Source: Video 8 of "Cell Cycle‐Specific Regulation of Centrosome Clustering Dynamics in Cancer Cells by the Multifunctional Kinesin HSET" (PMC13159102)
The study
The authors ask how extra centrosomes are gathered and dispersed in cancer cells, and what the minus-end-directed motor HSET and the pericentriolar protein CDK5RAP2 do in this. They overexpress CDK5RAP2 in U2OS cells to create foci of pericentriolar material (PCM) and follow their motion.

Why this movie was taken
It is the condition with CDK5RAP2 alone, without added HSET, rapamycin or cold treatment, for comparison with cells also given HSET. Green is mNeonGreen-FKBP-CDK5RAP2, live confocal imaging. Coloured lines are Imaris tracks of foci; colour gives track displacement (straight line from first to last position), from purple (0.408) to red (8.573), probably in µm. Single panel. Scale bar 8 µm. The clock starts at 0:00; its units are not stated and the colour bar partly covers it at the end.

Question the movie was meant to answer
How do CDK5RAP2 foci move in a cell without added HSET, and how far does each go?

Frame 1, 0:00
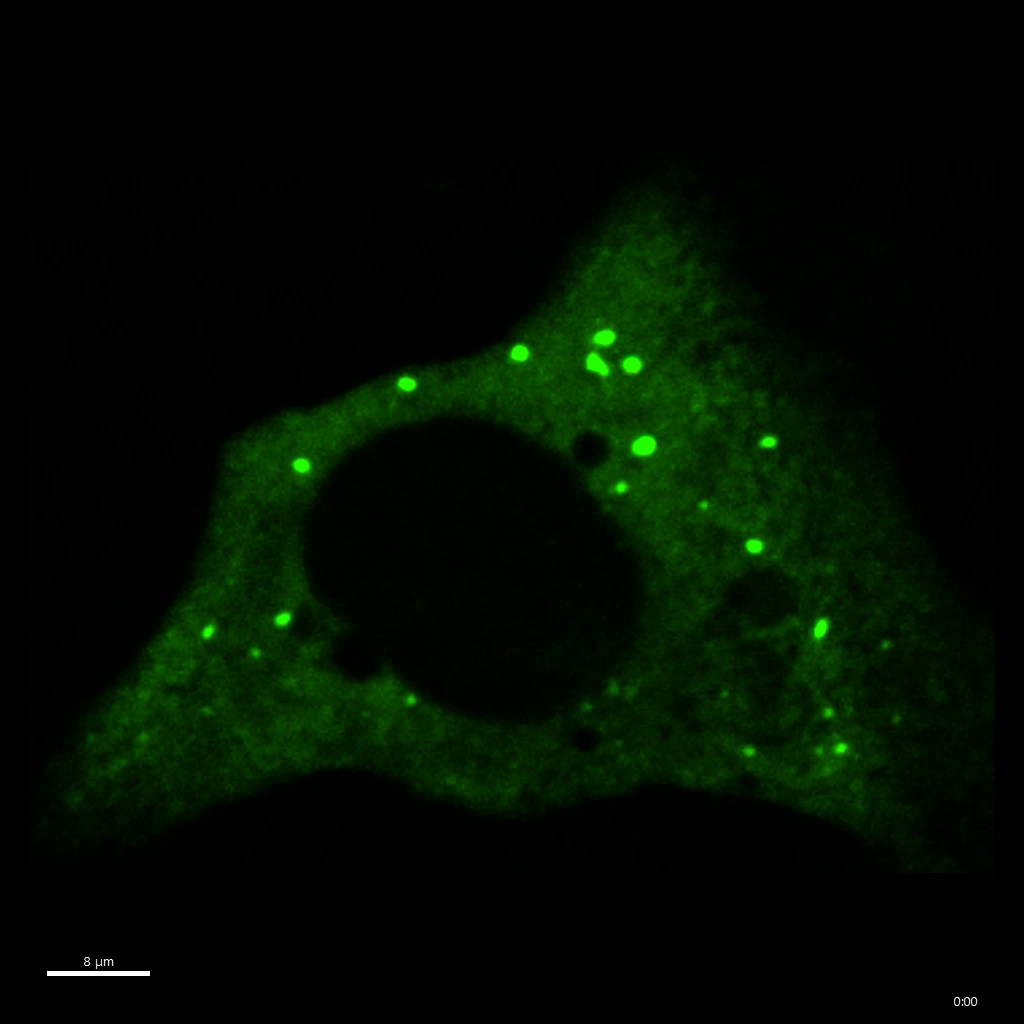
This is a spread U2OS cell, probably in interphase, since its large nucleus excludes the CDK5RAP2 fusion cleanly and so appears to have an intact envelope. Normally such a cell keeps CDK5RAP2 mainly in the PCM of one or two centrosomes, where it helps recruit and activate γ-tubulin complexes that nucleate microtubules. From other work, dynein and HSET (KIFC1) can draw microtubule-organising structures together, while plus-end-directed motors and microtubule pushing can separate them.

Here the overexpressed protein fills the cytoplasm as a diffuse pool and has also condensed into about twenty or more foci, far more than the normal centrosome number. The larger ones are roughly 1–2 µm across, and fainter, smaller ones may be younger assemblies or foci partly out of the focal plane. This marker alone cannot show which contain centrioles or nucleate microtubules.

The foci start dispersed: some lie beside the nucleus, others along the cell margin or in the peripheral cytoplasm. Three sit close together at the base of a protrusion, one of them bilobed, perhaps two foci touching or fusing. With only endogenous HSET presumably present, the experiment asks whether foci stay put, wander, or travel directionally and gather. No motion can be judged yet.

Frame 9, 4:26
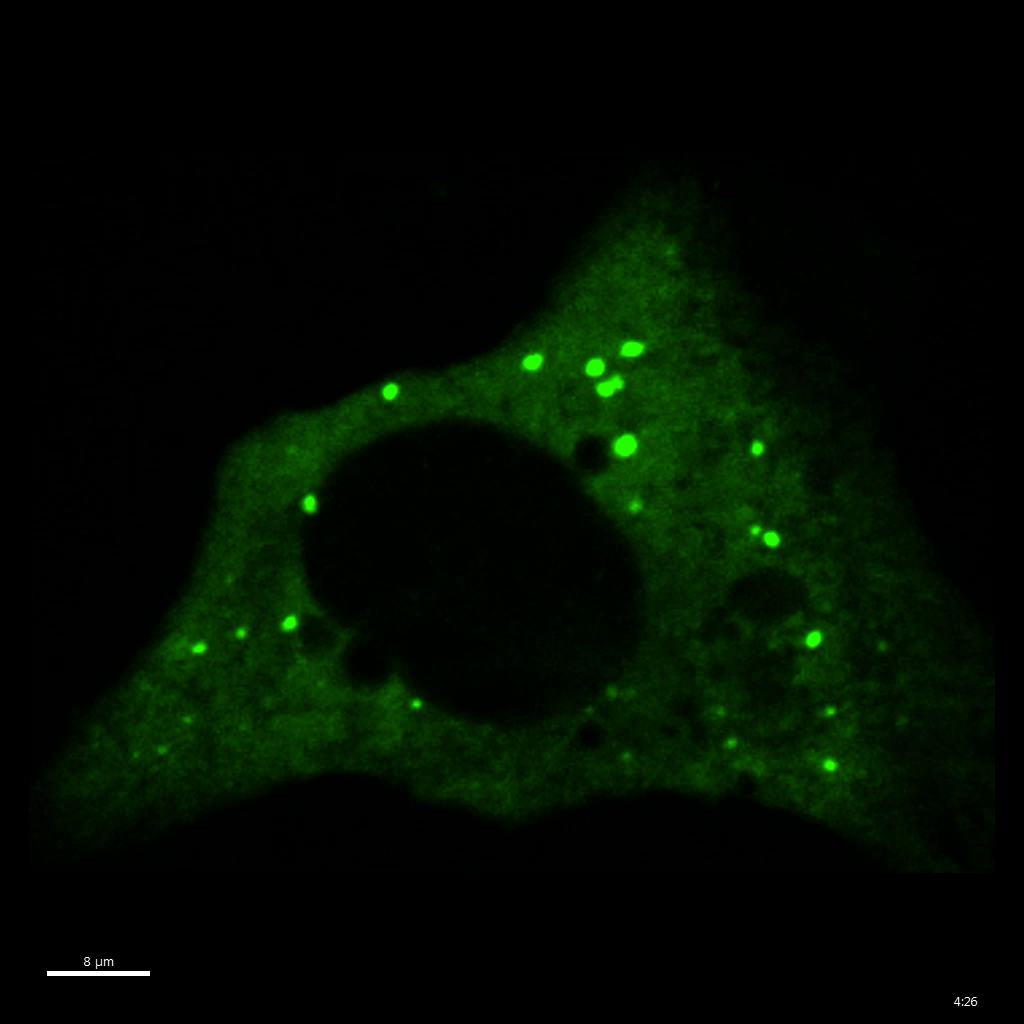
The CDK5RAP2 foci are moving individually rather than gathering at one point. The nucleus and the vacuole-like spaces beside it barely shift, so whole-cell drift cannot explain the roughly 1–4 µm displacements. Neighbours also take different directions: one focus slides about 3 µm along the nuclear margin, while the largest moves about 1.5 µm toward the nucleus.

At the base of the protrusion, the three foci reshuffle. One passes between the other two and ends close to the bilobed focus, which turns but keeps its two lobes. That weakens my suggestion of fusion, and probably means the material is too stiff to round up quickly, or that two foci are only touching.

To the other side of the nucleus, a small focus travels about 4 µm and closes a 5 µm gap to a brighter one to about 1.4 µm, without merging. Such local approaches could reflect endogenous dynein or HSET acting on microtubules, but pushing microtubules, cytoplasmic flow or chance encounters would also fit.

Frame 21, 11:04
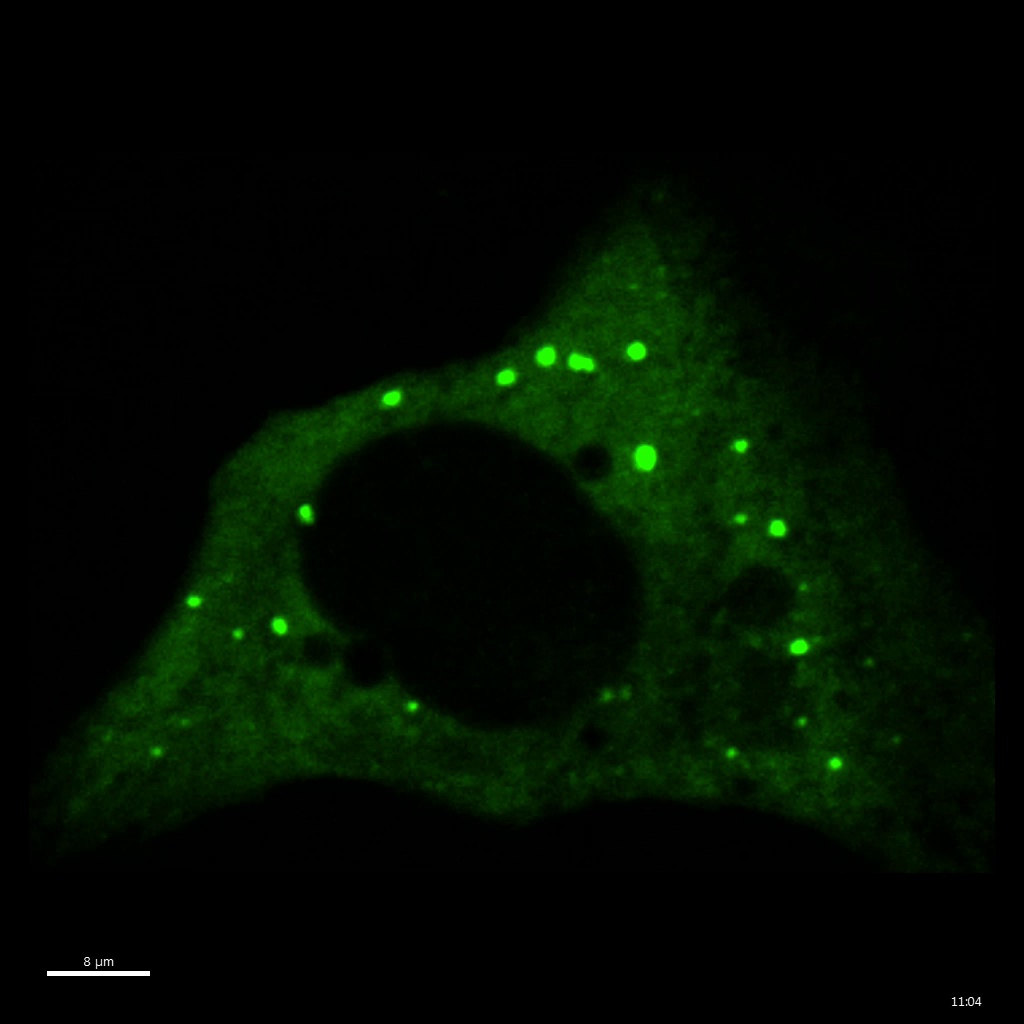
The CDK5RAP2 foci move in bursts and pauses, and two of them have apparently coalesced. A small focus 4–5 µm from the largest one, beside the nucleus, hangs back, is still about 3.4 µm away at 7:12, and touches it as a bump by 8:18. By 11:04 only one compact body remains, and its outline has grown from about 3.3 to 4 µm², roughly the 0.8 µm² of the small focus. That supports real joining rather than one focus hiding behind the other, and so qualifies my suggestion that the material is too stiff to round up.

The bilobed focus still keeps its two lobes. Its neighbour runs about 4.5 µm along the margin between roughly 6:38 and 8:18, then stalls, leaving that group in a loose row.

Attraction is not lasting: the pair that had closed to 1.4 µm separates to about 5 µm, then returns to 3 µm. Fast runs along a nearly still nucleus suggest microtubule-based transport, probably by dynein or endogenous HSET, but without a stable common destination.

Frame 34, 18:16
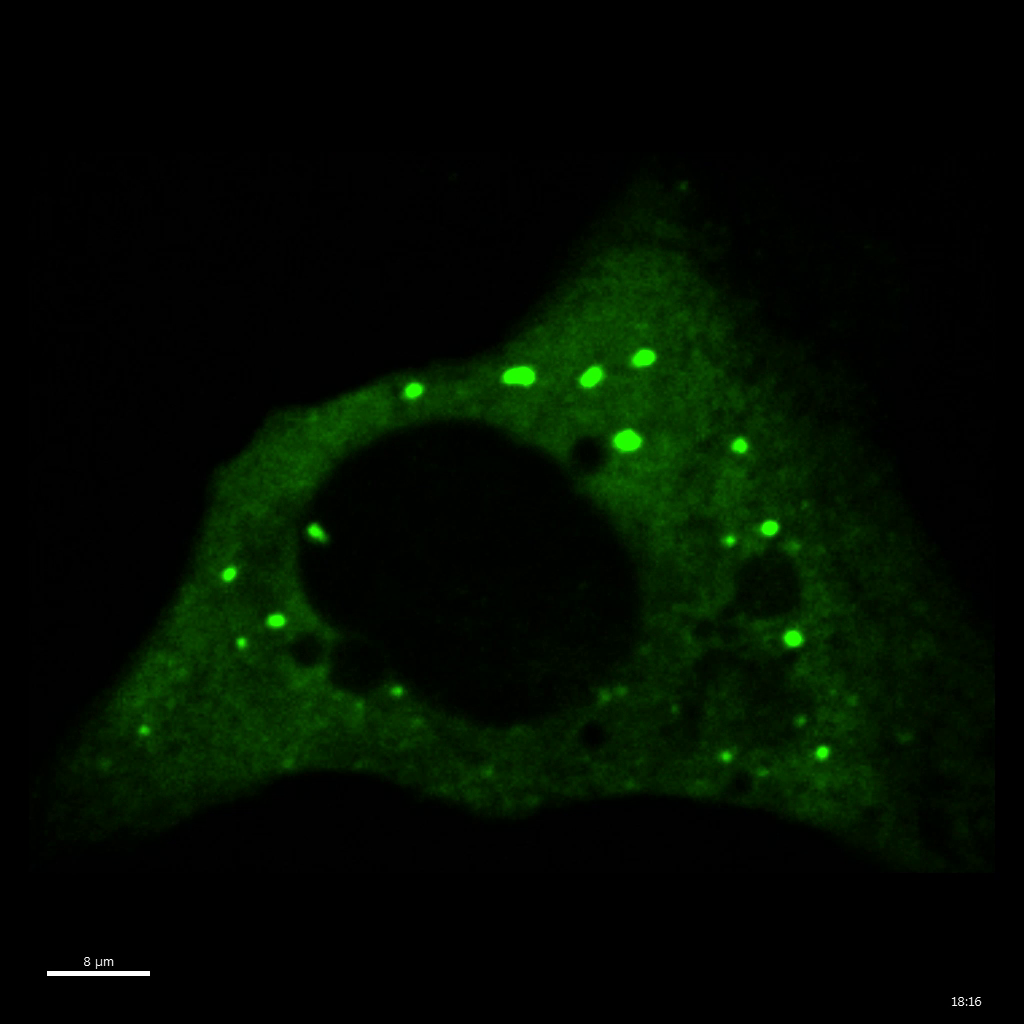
Two CDK5RAP2 foci join and stay together, but the population still does not gather at one place. In the row near the protrusion, two foci about 3 µm apart meet between roughly 12:11 and 13:17. They first form a two-lobed body and by about 16:03 a smoother rod, still elongated at 18:16. The older bilobed focus draws out into a narrow dumbbell near 14:23, then shortens into an oval. Slow joining of a very viscous or gel-like condensate would look like this, but full fusion is not shown: a two-lobed body turning in depth would also hide its waist, and the signal is saturated inside the bright foci. The stretching suggests opposing pulls, perhaps from microtubules or motors, but tumbling could also contribute.

Elsewhere, a focus at the far margin jumps about 2–3 µm inward over the same short period, then nearly stops. The small focus beyond the nucleus wanders near its brighter neighbour without joining it. Contact therefore seems local and occasional, with no cell-wide convergence.

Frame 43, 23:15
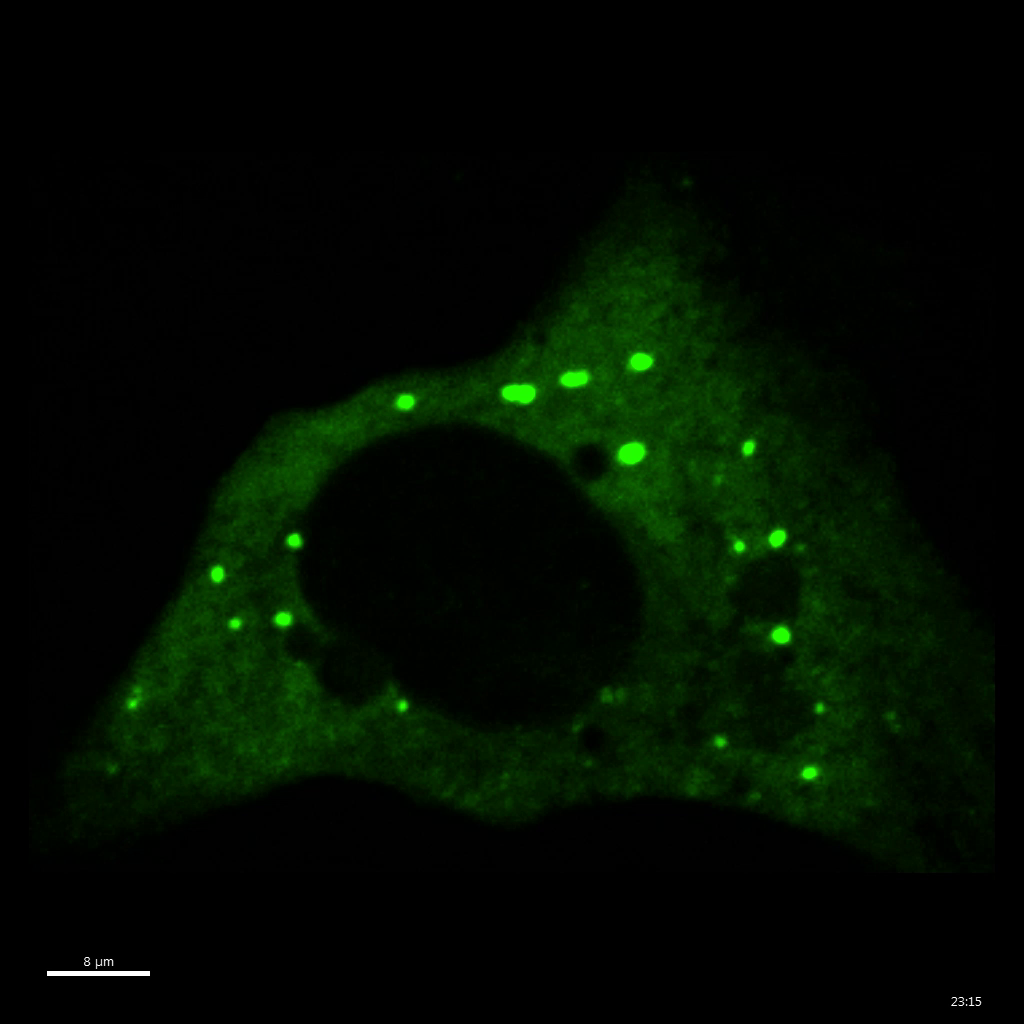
The CDK5RAP2 foci stick together without clearly coalescing. The rod formed in the row near the protrusion again shows two distinct lobes by 23:15, at about the same overall length, and its oval neighbour has lengthened and looks two-lobed again. The smooth outlines seen before probably reflected partly joined, gel-like bodies turning in depth, although renewed pulling could also re-expose the lobes.

Movement remains local. The rod and the oval draw from about 5.7 to 4.5 µm apart, while the oval moves away from the next focus in the row. A focus overlapping the nuclear edge shifts roughly 1.7 µm outward, and the pair beyond the nucleus stays about 3 µm apart. The largest focus shifts mainly along with the vacuole beside it, so it is probably carried by the surrounding cytoplasm. The cell is imaged afresh only about once a minute, so brief pauses and the speed of bursts are uncertain, but a shared gathering point is still absent.

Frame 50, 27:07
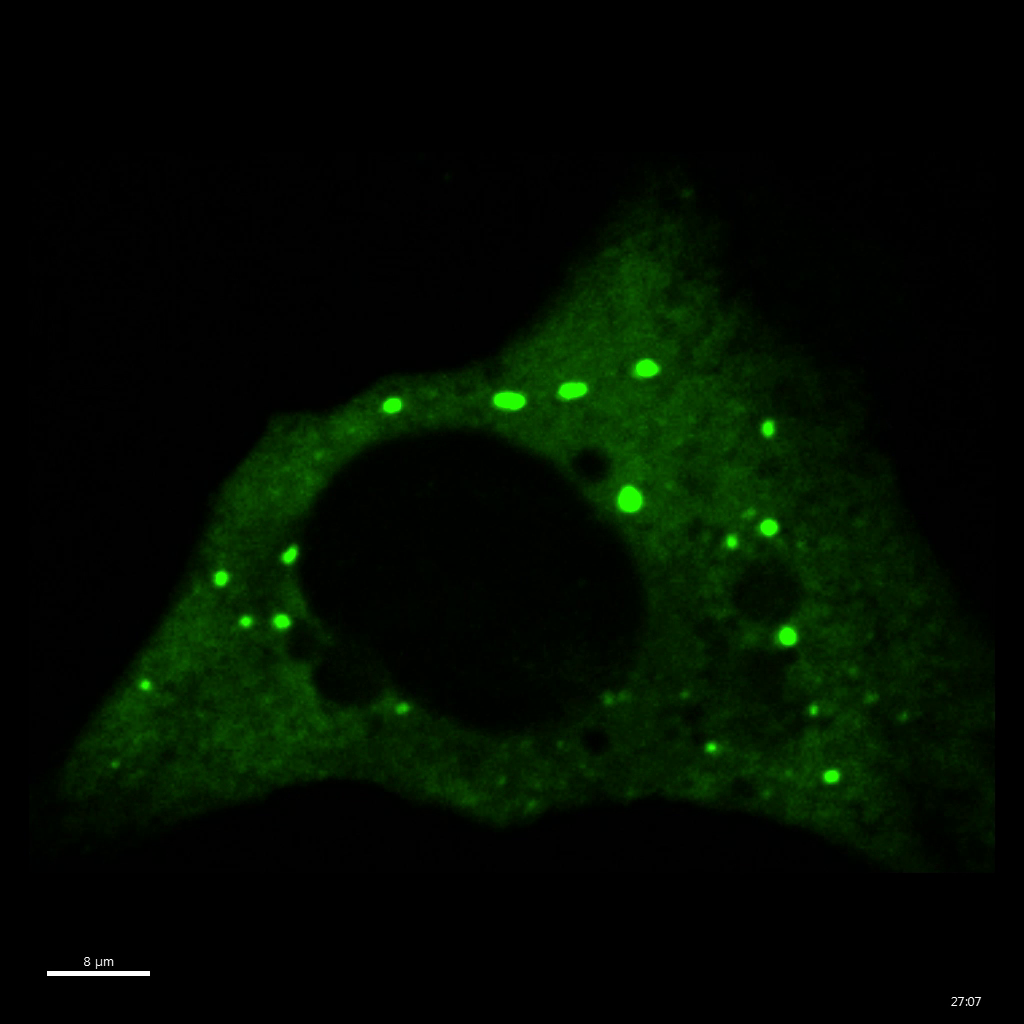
The largest CDK5RAP2 focus makes a sudden directed run and then loses direction. Between 23:48 and 24:21 it travels about 4 µm down the nuclear flank, then wavers by roughly 1 µm. The vacuole beside it barely moves, so local flow carrying both cannot explain this run, unlike the shared shift I described earlier. A motor pulling along a microtubule, or a growing microtubule pushing, fits better. The repeated image just before it leaves the speed uncertain.

In the row near the protrusion, the rod and the oval both swing to an oblique angle by 25:28 and back by 26:34. The rod's two lobes blur while its length stays nearly constant, supporting a stiff, partly joined body turning in depth rather than true fusion.

That row loosens slightly, with rod and oval about 5 µm apart again. Beyond the largest focus, one focus shifts about 2 µm outward, and the one at the opposite nuclear edge steps about 1.5 µm off the nucleus, while a focus near the far margin moves about 1.7 µm inward, so movements still do not converge.

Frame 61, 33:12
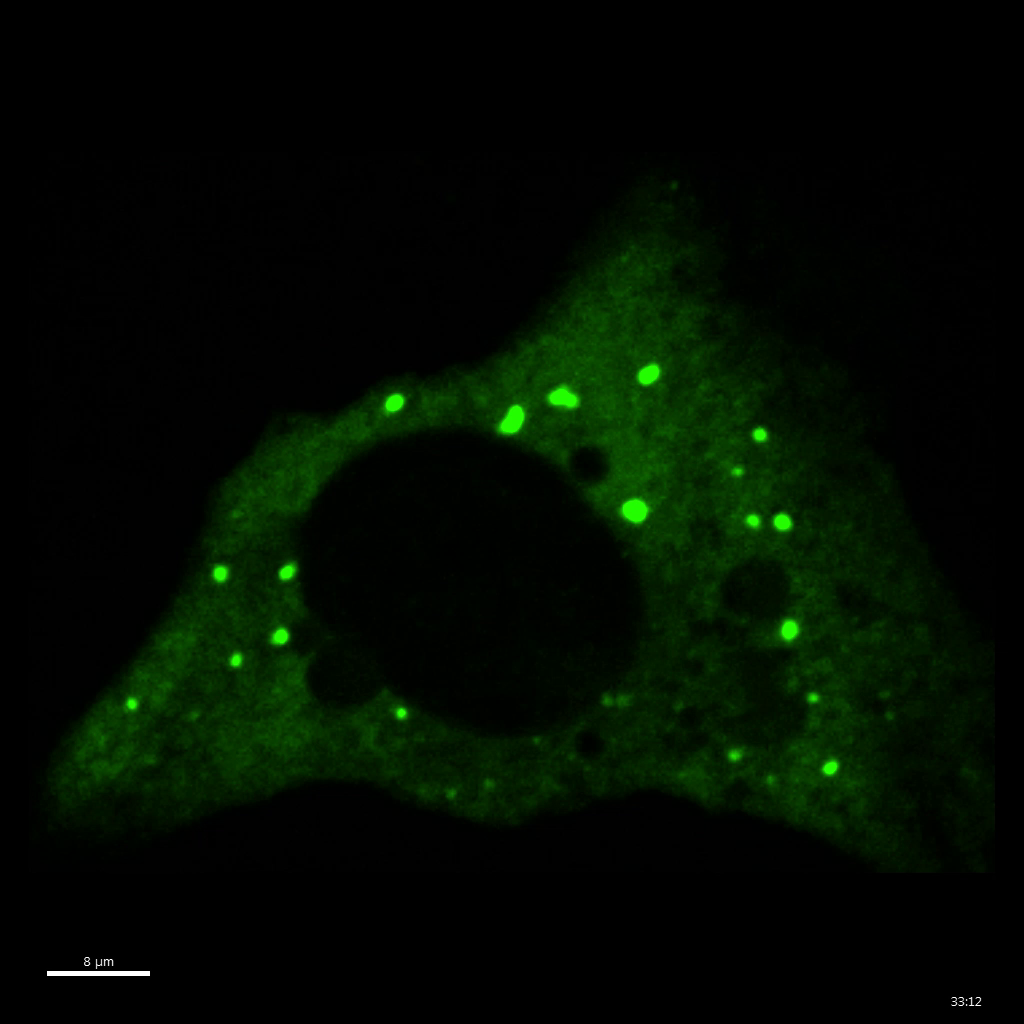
The CDK5RAP2 foci keep turning, approaching and separating locally, without a lasting common destination. In the row near the protrusion, the rod pivots steeply between 31:00 and 32:06 and comes to rest against the nuclear edge, about 1.5 µm from its earlier position. It stays nearly as long and shows a waist again, while its oval neighbour turns knobbly, supporting stiff, partly joined bodies. A pull or push on one end, probably through microtubules, would explain the pivot, though rotational diffusion could add to it.

Beyond the nucleus, two small foci linger near the brighter one until 32:06; then one lies about 4 µm toward the protrusion and the other about 2.3 µm from the bright focus, though their identities may have swapped. A bright focus in the far cytoplasm appears to run about 3.5 µm inward by 31:00 and return by 32:06. Across the nucleus, a small focus withdraws, widening its gap from 2.5 to 4 µm. Such reversals suggest competing forces rather than steady inward transport.

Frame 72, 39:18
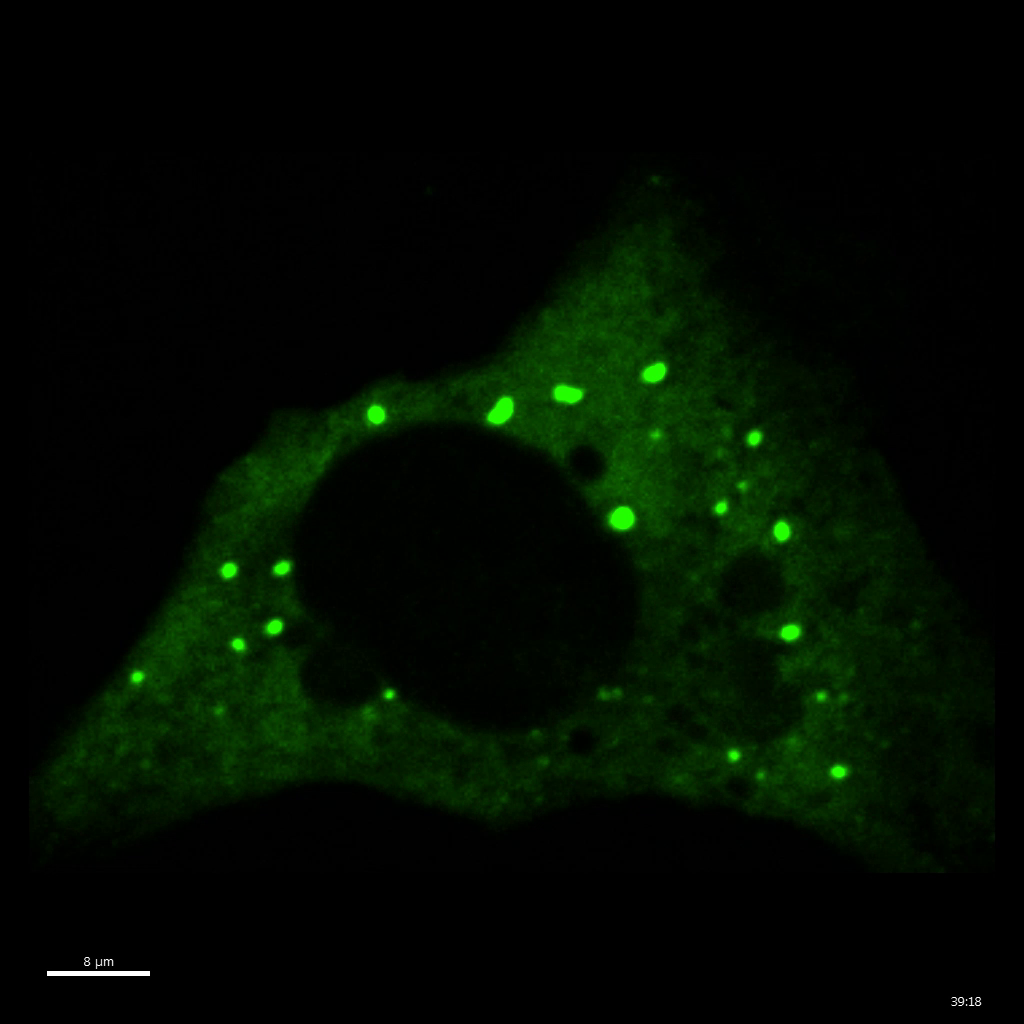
The CDK5RAP2 foci still form and lose local partnerships without gathering. Beyond the nucleus, the small focus leaves its brighter neighbour, their gap opening from 2.3 to about 5 µm by 36:32 and staying there, and ends nearer a fainter focus. Across the nucleus the opposite occurs: two pairs draw together by about 1 µm each, partly reversing the earlier withdrawal.

In the row near the protrusion, the rod swings upright, then lies obliquely toward the oval from 35:25 to 38:11, at one point under 4 µm away. It then tilts back as the gap widens to over 5 µm. Both bodies stay elongated and the oval is waisted again, so nearness alone does not make them join. Changing microtubule pulls or pushes probably explain this, though Brownian tumbling could contribute.

The largest focus shifts about 1 µm toward the nucleus between 36:32 and 37:05, then wavers beside it. A faint focus visible nearby at 38:11 lies about 7 µm away by 39:18, if it is the same one; it more likely entered the focal plane than budded off.

